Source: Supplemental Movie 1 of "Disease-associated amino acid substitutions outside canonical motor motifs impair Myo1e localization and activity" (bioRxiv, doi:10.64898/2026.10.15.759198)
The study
The authors examine two MYO1E missense variants, A92E and G562R, found in a patient with childhood steroid-resistant nephrotic syndrome. They test the localization of the proteins in mouse podocyte-derived cells and the ATPase activity, motility and thermal stability of purified protein.

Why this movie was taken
It is the wild-type (WT) condition of the in vitro motility assay; companion movies show the two variants under the same conditions. There are no cells. Purified human Myo1e motor-IQ fragment with a GFP tag (1 µM), made in insect cells, is attached to a coverslip through anti-GFP antibody. Fluorescent phalloidin-labelled actin filaments (white on black; actin from rabbit skeletal muscle) are added, then motility buffer with 2 mM ATP, calmodulin and methylcellulose. The myosin itself is not shown. Single-panel widefield fluorescence, 63x objective, one frame every 10 s for 10 min; clock at top left (min:s). Scale bar 10 µm.

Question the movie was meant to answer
What do actin filaments do over time on a surface coated with wild-type Myo1e in the presence of ATP?

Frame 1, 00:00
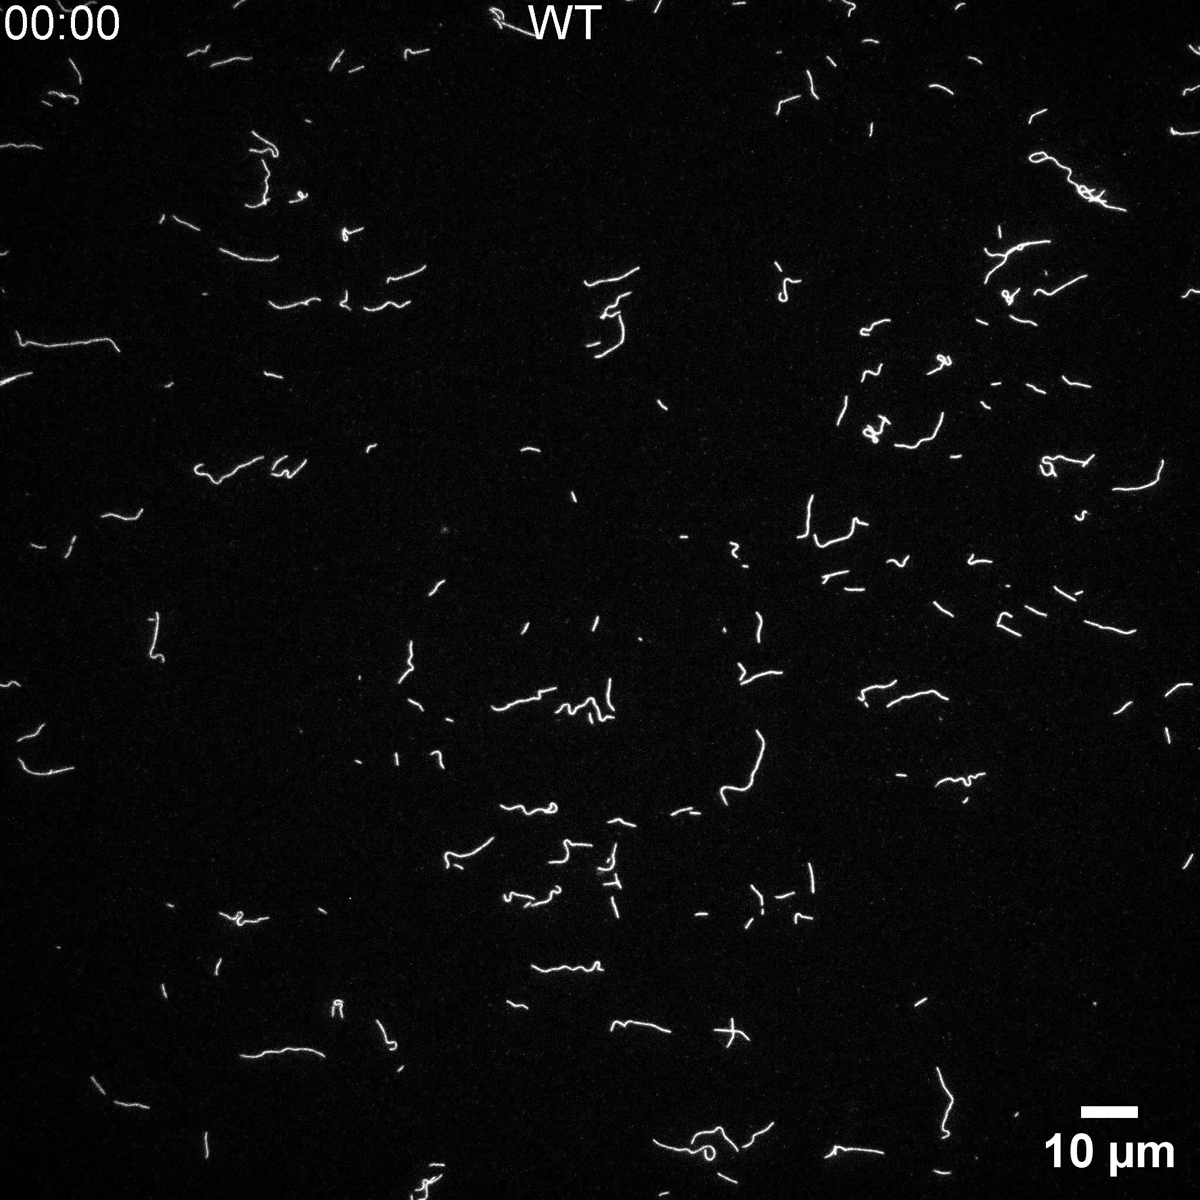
Many surface-bound Myo1e motors share the work of moving each actin filament in this reconstituted system. Myo1e is a single-headed class I myosin that, in podocytes, connects membrane to actin. The fragment used here keeps the ATPase motor and the calmodulin-binding IQ lever arm but lacks the membrane-binding tail, so the GFP–antibody link takes over as the anchor. In each cycle, a head binds actin, releases phosphate and ADP as its lever swings, then lets go when new ATP binds. Because myosin-I motors walk toward the barbed end, anchored heads should push filaments along with the pointed end leading. Phalloidin blocks disassembly, and methylcellulose keeps filaments near the surface, so the assay probes whether wild-type motors convert ATP into sustained gliding, and how fast.

At 00:00, well-separated filaments, from about 1 to nearly 20 µm long, lie in sharp focus, consistent with capture by the motor layer. Many are hooked, kinked or looped within a few micrometres, much tighter than thermal bending usually makes actin, so they are probably held at several points along their length. Those bends could date from landing or from motors already pushing against a stuck segment. One frame cannot separate these, and it shows neither movement nor filament polarity.

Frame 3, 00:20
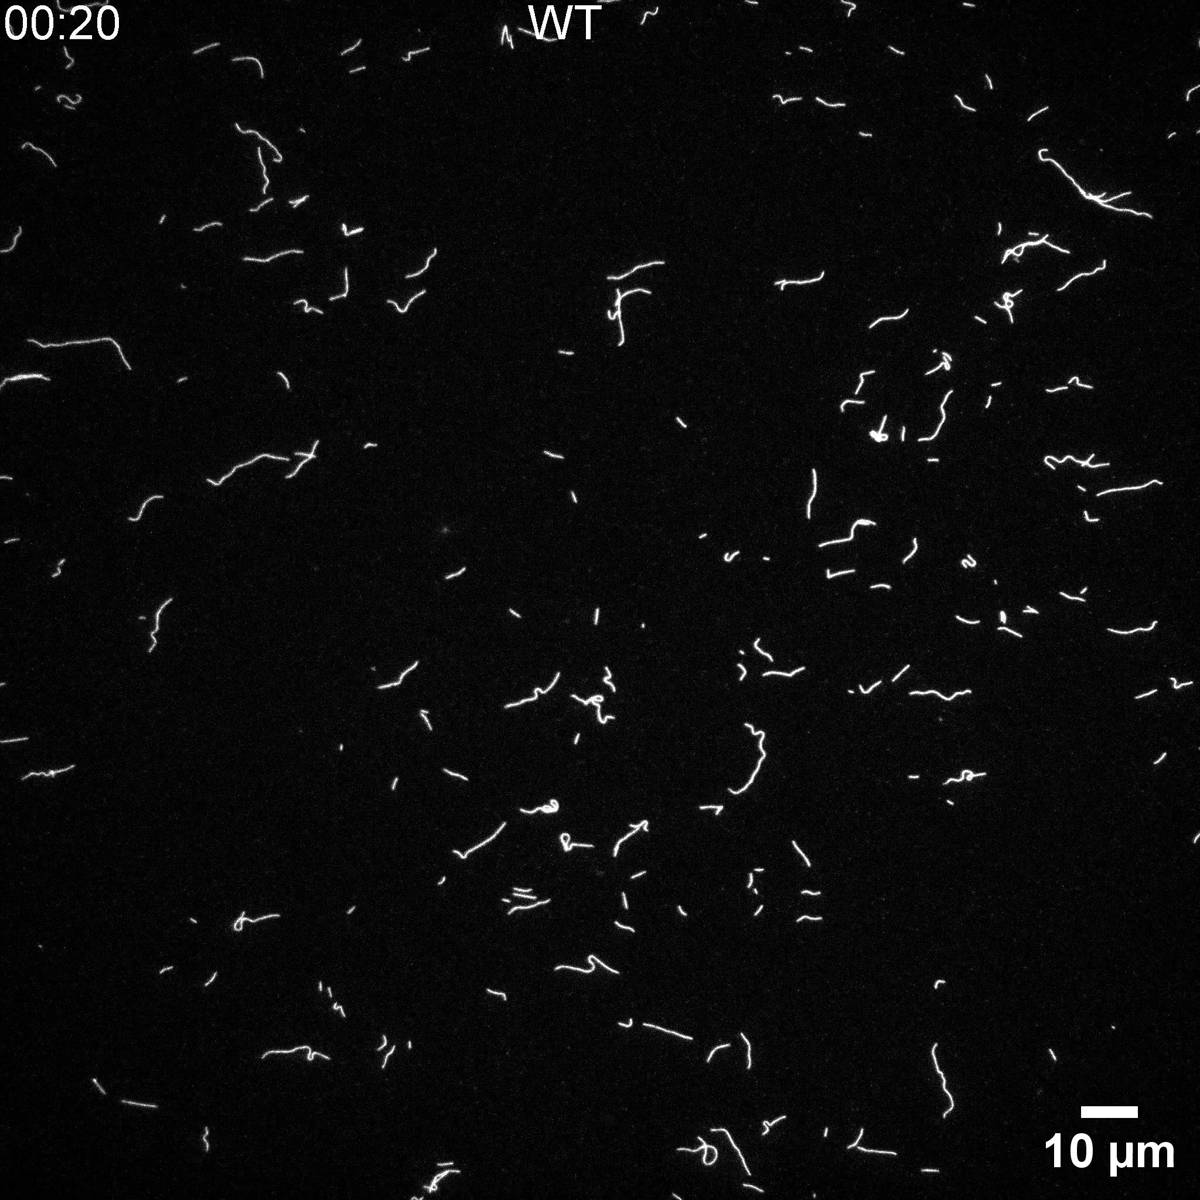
Wild-type Myo1e heads are using ATP to push actin along the surface. Many filaments slide lengthwise, with the rear following the path of the front, and several advance about 4 µm in 20 s, roughly 0.2 µm/s. Neighbours travel in different directions, although many go the same way, so flow or stage drift alone cannot explain it. Each filament's polarity probably sets its course.

Progress is uneven. Some short filaments hardly move, and one longer filament keeps its front curled in place while its tail advances and the coil tightens. This supports the earlier idea that motors bend actin by pushing against a stuck segment, perhaps one held by inactive heads or bound nonspecifically. Another hooked filament separates into a short hook and a straight piece about 10 µm long that moves on. Motor strain at the bend probably broke it, since phalloidin opposes depolymerization; light damage could also have weakened it.

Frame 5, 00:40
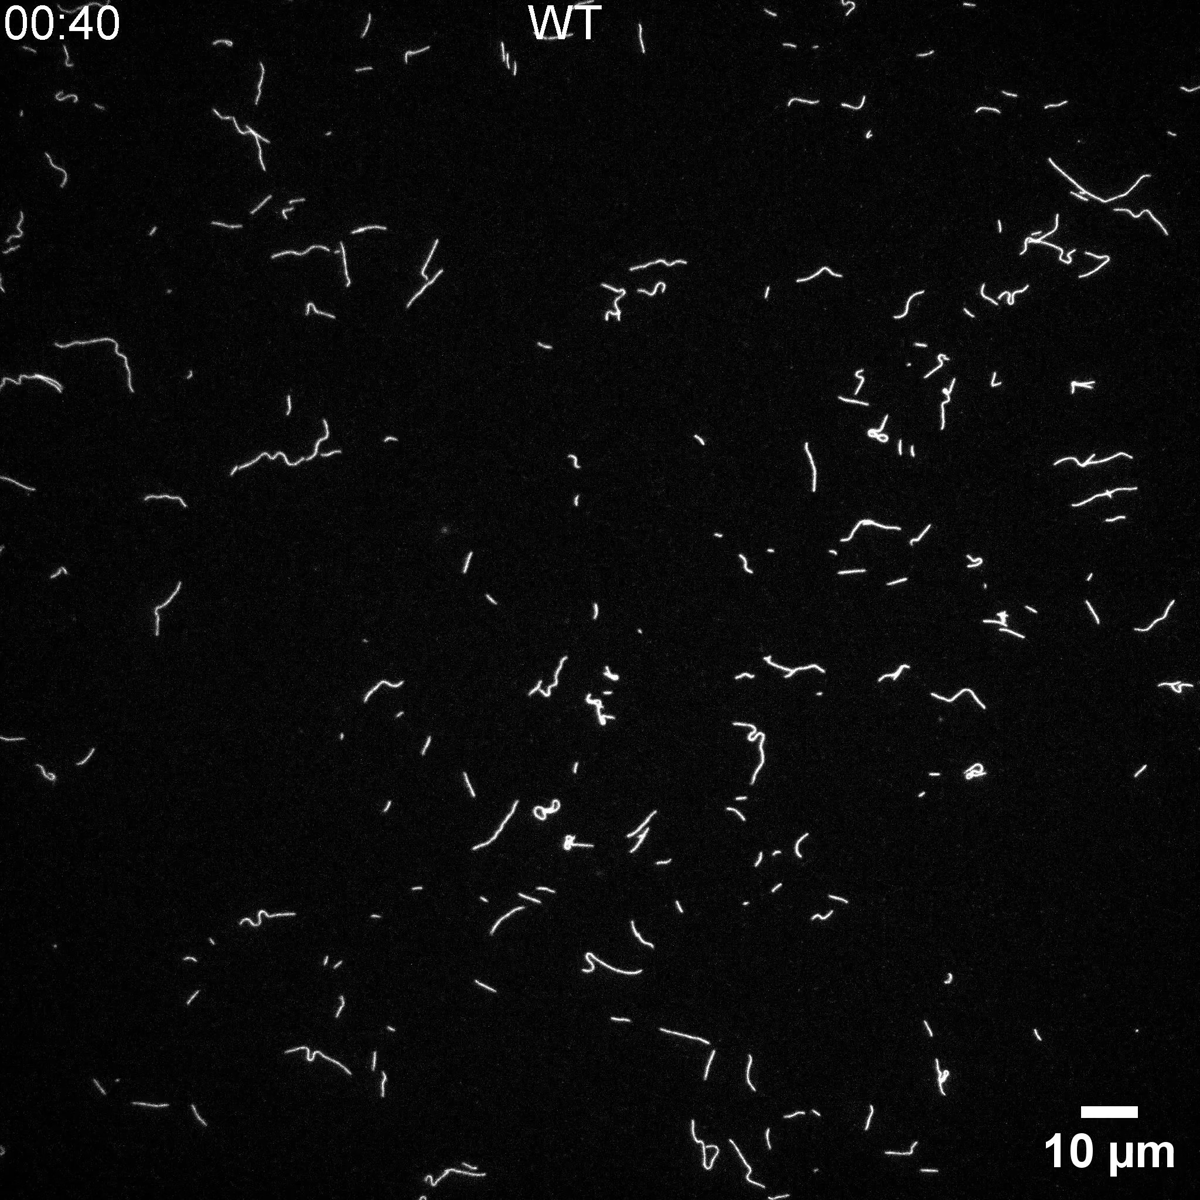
Wild-type Myo1e keeps gliding actin at about the same pace, and several of the longest filaments again advance roughly 4–5 µm in 20 s. One carries its sharp bend as a track, with the tail entering the turn the front took, as expected when successive motors pass a filament along its own axis.

The motors also keep pushing when the front is blocked. The coil noted earlier has drawn in its straight tail to become a closed figure-eight, and other filaments now curl at the front while their rear advances. Their combined force evidently exceeds what a stalled filament can bear before buckling. A wavy filament, by contrast, straightens as it advances, so some obstruction is reversible.

Near the bottom of the field, a filament over 10 µm long sheds a short leading piece that glides away while the remainder folds up. This supports mechanical breakage, possibly aided by light damage.

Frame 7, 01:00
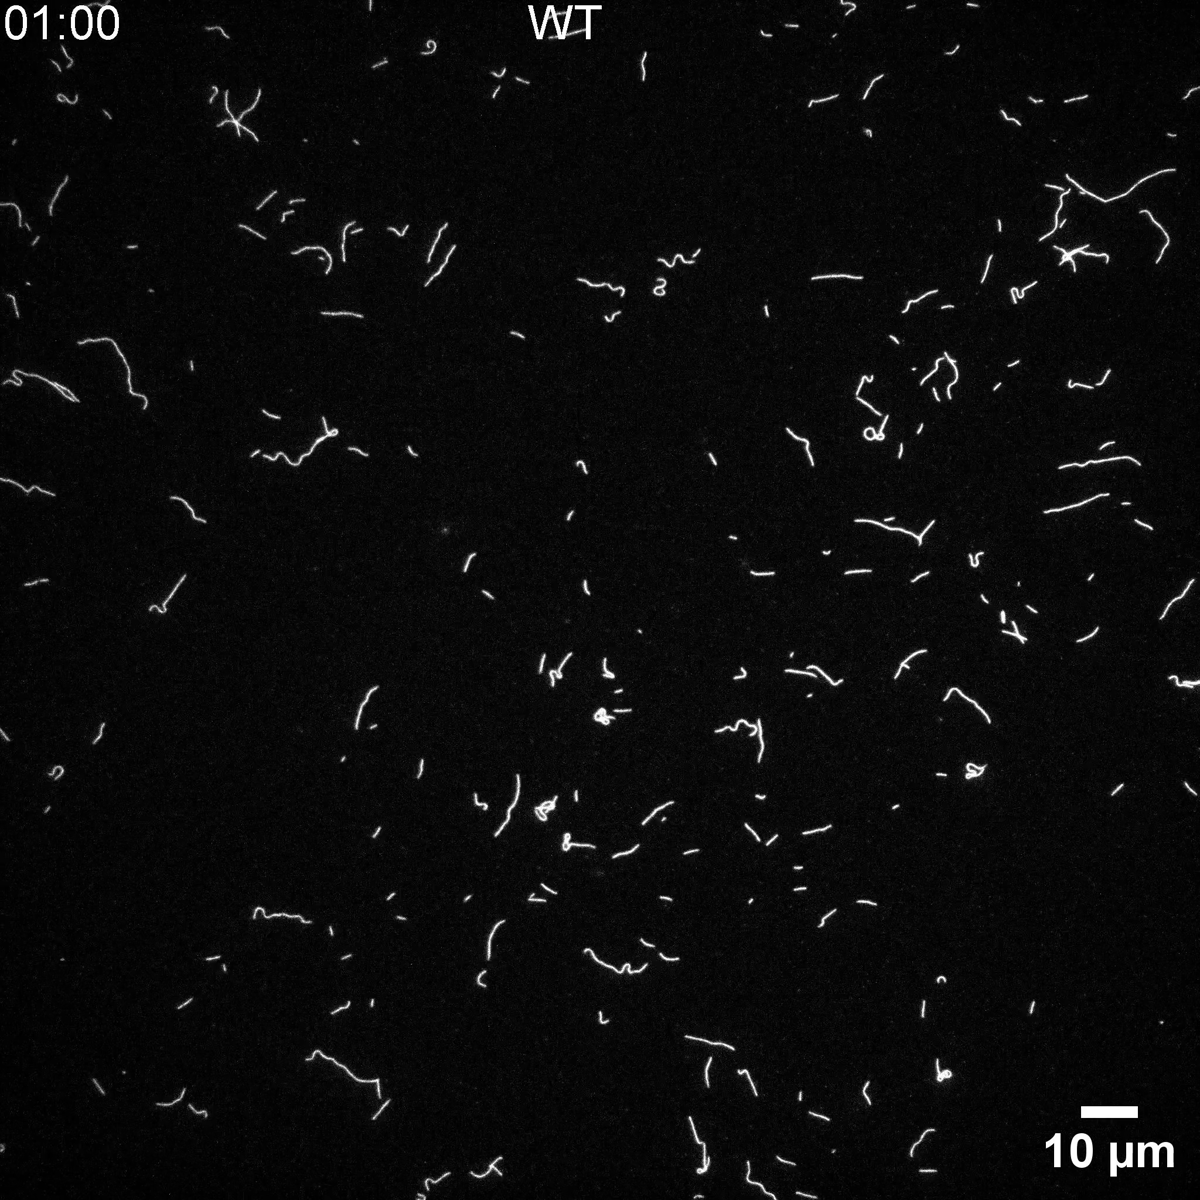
Wild-type Myo1e still drives gliding at roughly 0.2 µm/s, with no sign of slowing after a minute. The long V-shaped filament in the upper right advances about 4 µm while its corner stays put, so the motors feed successive segments through the same turn. A straightened filament in the upper middle covers a similar distance.

Motor push continues to separate winners from stalled filaments. The closed figure-eight has crumpled into a tighter knot, while another loop nearer the right keeps its short straight tail almost unchanged, probably because inactive heads or tangling hold it.

A small hooked filament on the right resolves into two short pieces within 10 s, and one moves away, consistent with breakage at the bend. Nearby, however, short filaments lying across longer ones slide off, and one long filament glides left. Crossings can therefore mimic breakage, so some apparent fragmentation may be overlapping filaments parting. Their ready separation suggests little actin–actin cross-linking, with force coming from the surface-bound motors.

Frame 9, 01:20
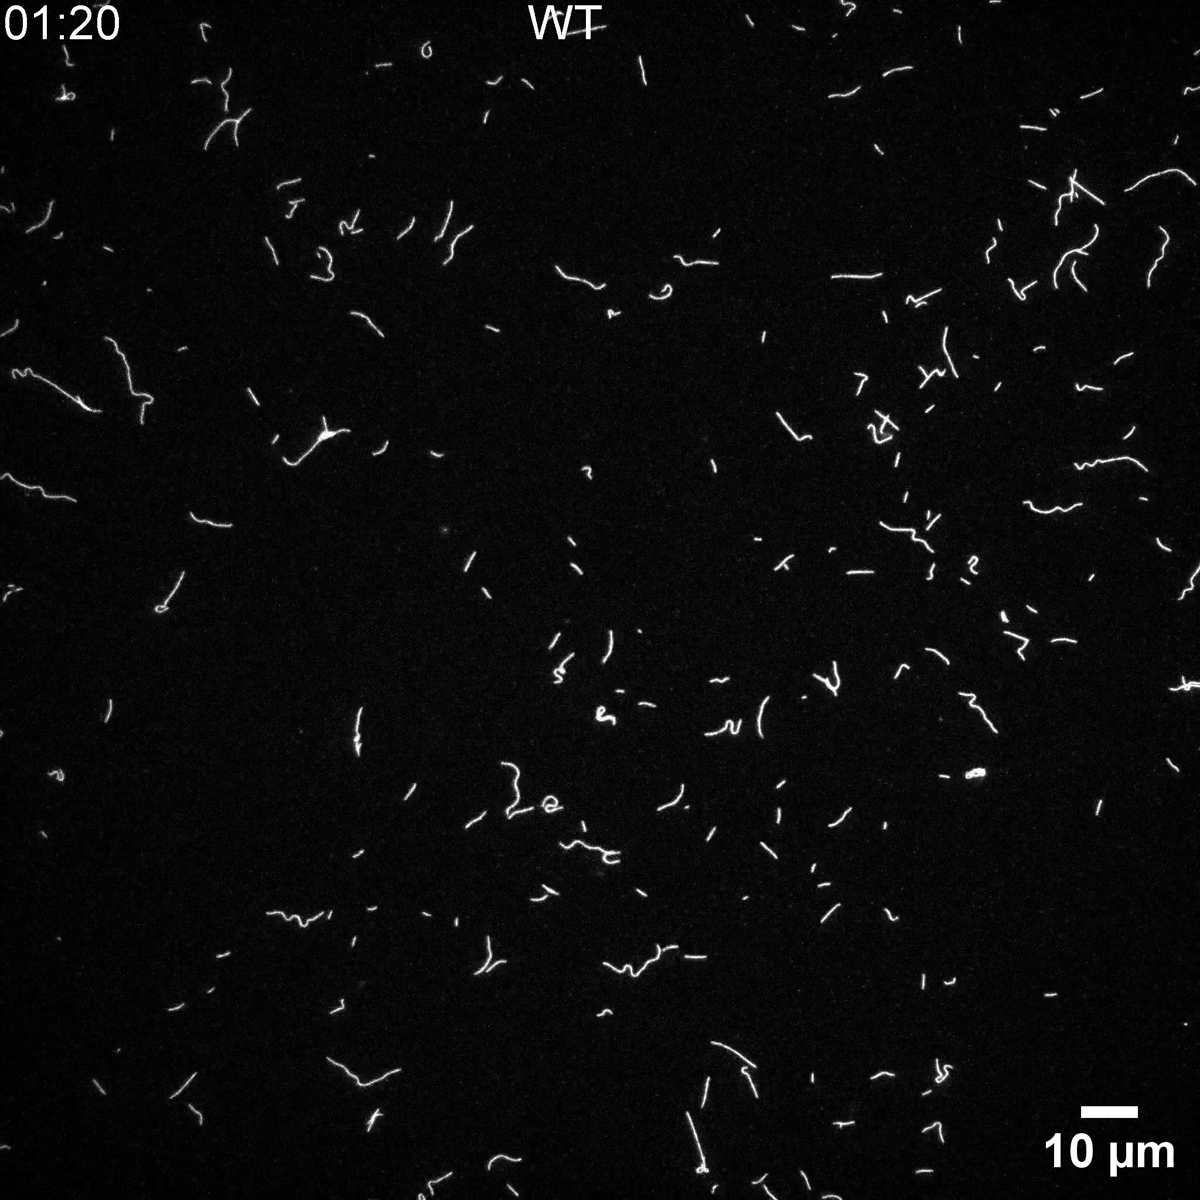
Wild-type Myo1e keeps actin gliding without visible slowing: freely moving filaments typically cover about 0.23 µm/s, while the straight filament in the upper middle is a little slower at about 3.5 µm in 20 s.

The long V-shaped filament separates at its corner by 01:10. The longer arm continues rightward, while the shorter arm barely advances. Since this filament had been feeding through that bend, breakage is more likely than two filaments uncrossing. Motors pulling the front against a held rear probably put the bend under tension, and light damage could have weakened it.

Stalling can be reversible. Near the lower center, one coil with a straight tail pays out rightward into a wavy filament and runs into another filament coming the opposite way, whose front curls back at the contact. Opposed travel on one motor surface fits opposite filament polarity. A neighbouring knot opens to a ring as a straight segment moves away leftward. Motors may pull such filaments free once an end escapes or a holding bond lets go, though breakage could also release a segment. Another knot farther right instead packs tighter, so the same motor activity can either resolve or compact a tangle.

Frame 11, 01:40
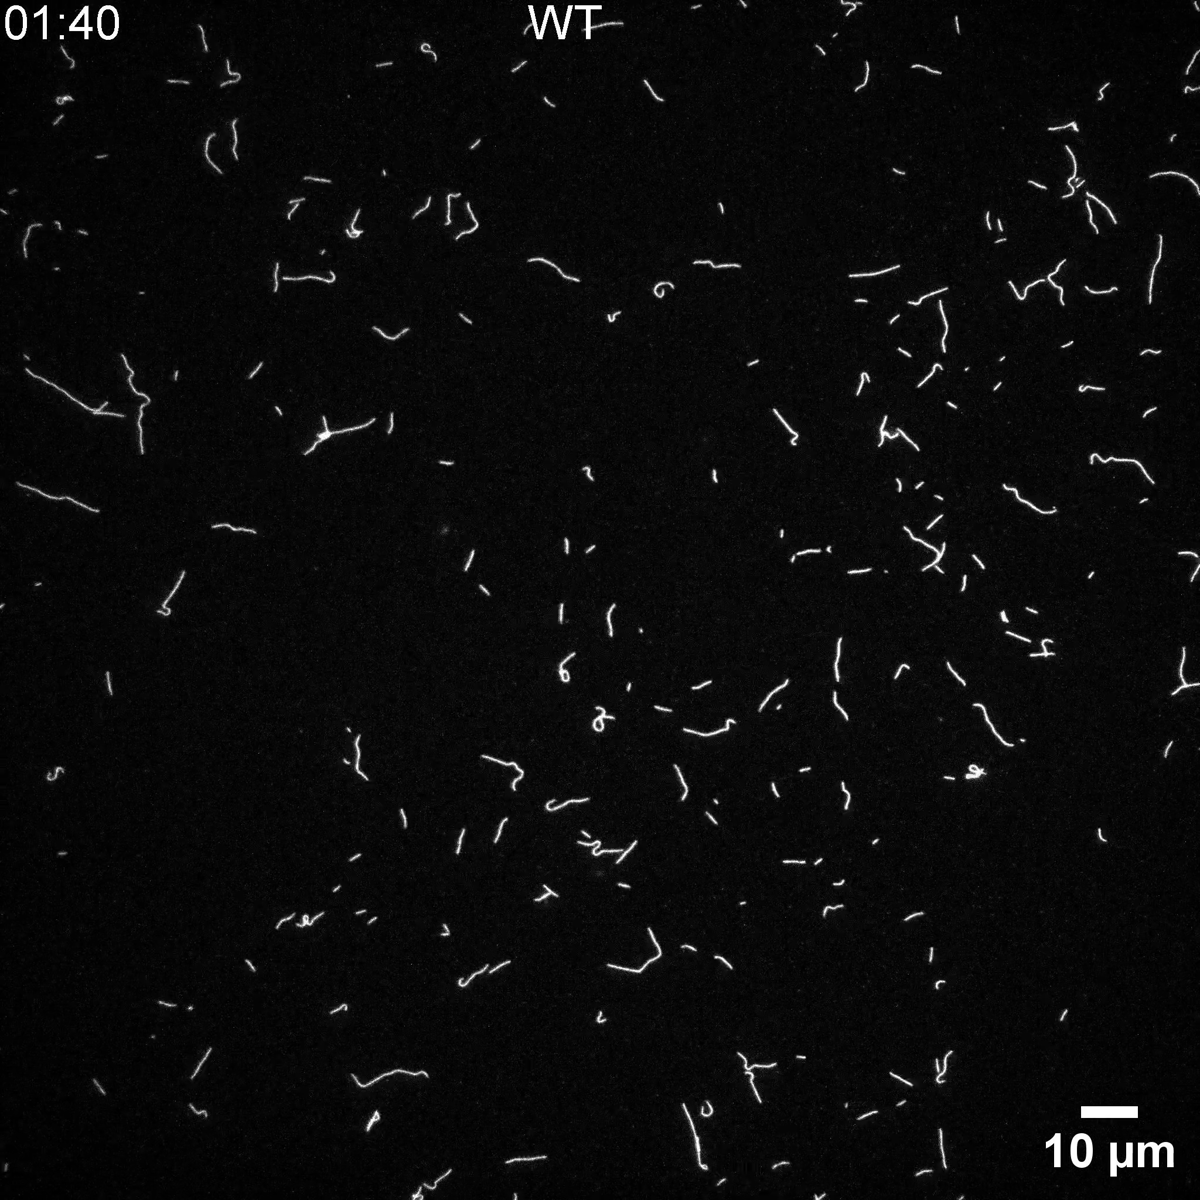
Wild-type Myo1e keeps gliding actin at its early pace, with free filaments typically near 0.23 µm/s. The straight filament in the upper middle is slower, at roughly 3 µm in 20 s, and near the lower left an angled filament feeds about 4–5 µm through a corner that stays put.

The same motors continue to relieve and create buckles. Two long filaments at the left edge straighten their wavy rears as they advance, probably because freed front segments can now pull the slack along. The ring in the lower center unwinds into a hook with a straight lead, and the compact knot to its right loosens into a loop, so its earlier packing was not permanent. Meanwhile, a wavy filament about 11 µm long at lower left buckles more deeply against a nearly fixed front and by 01:40 is two pieces, the leading one curled. Motor compression probably broke it at a sharp bend, possibly aided by light damage. A looped filament on the left stays nearly in place.

Right of center, a V-shaped pair overlaps and then parts end to end, apparently gliding in opposite directions. This favours two separate filaments of opposite polarity over breakage, and argues against bulk flow.

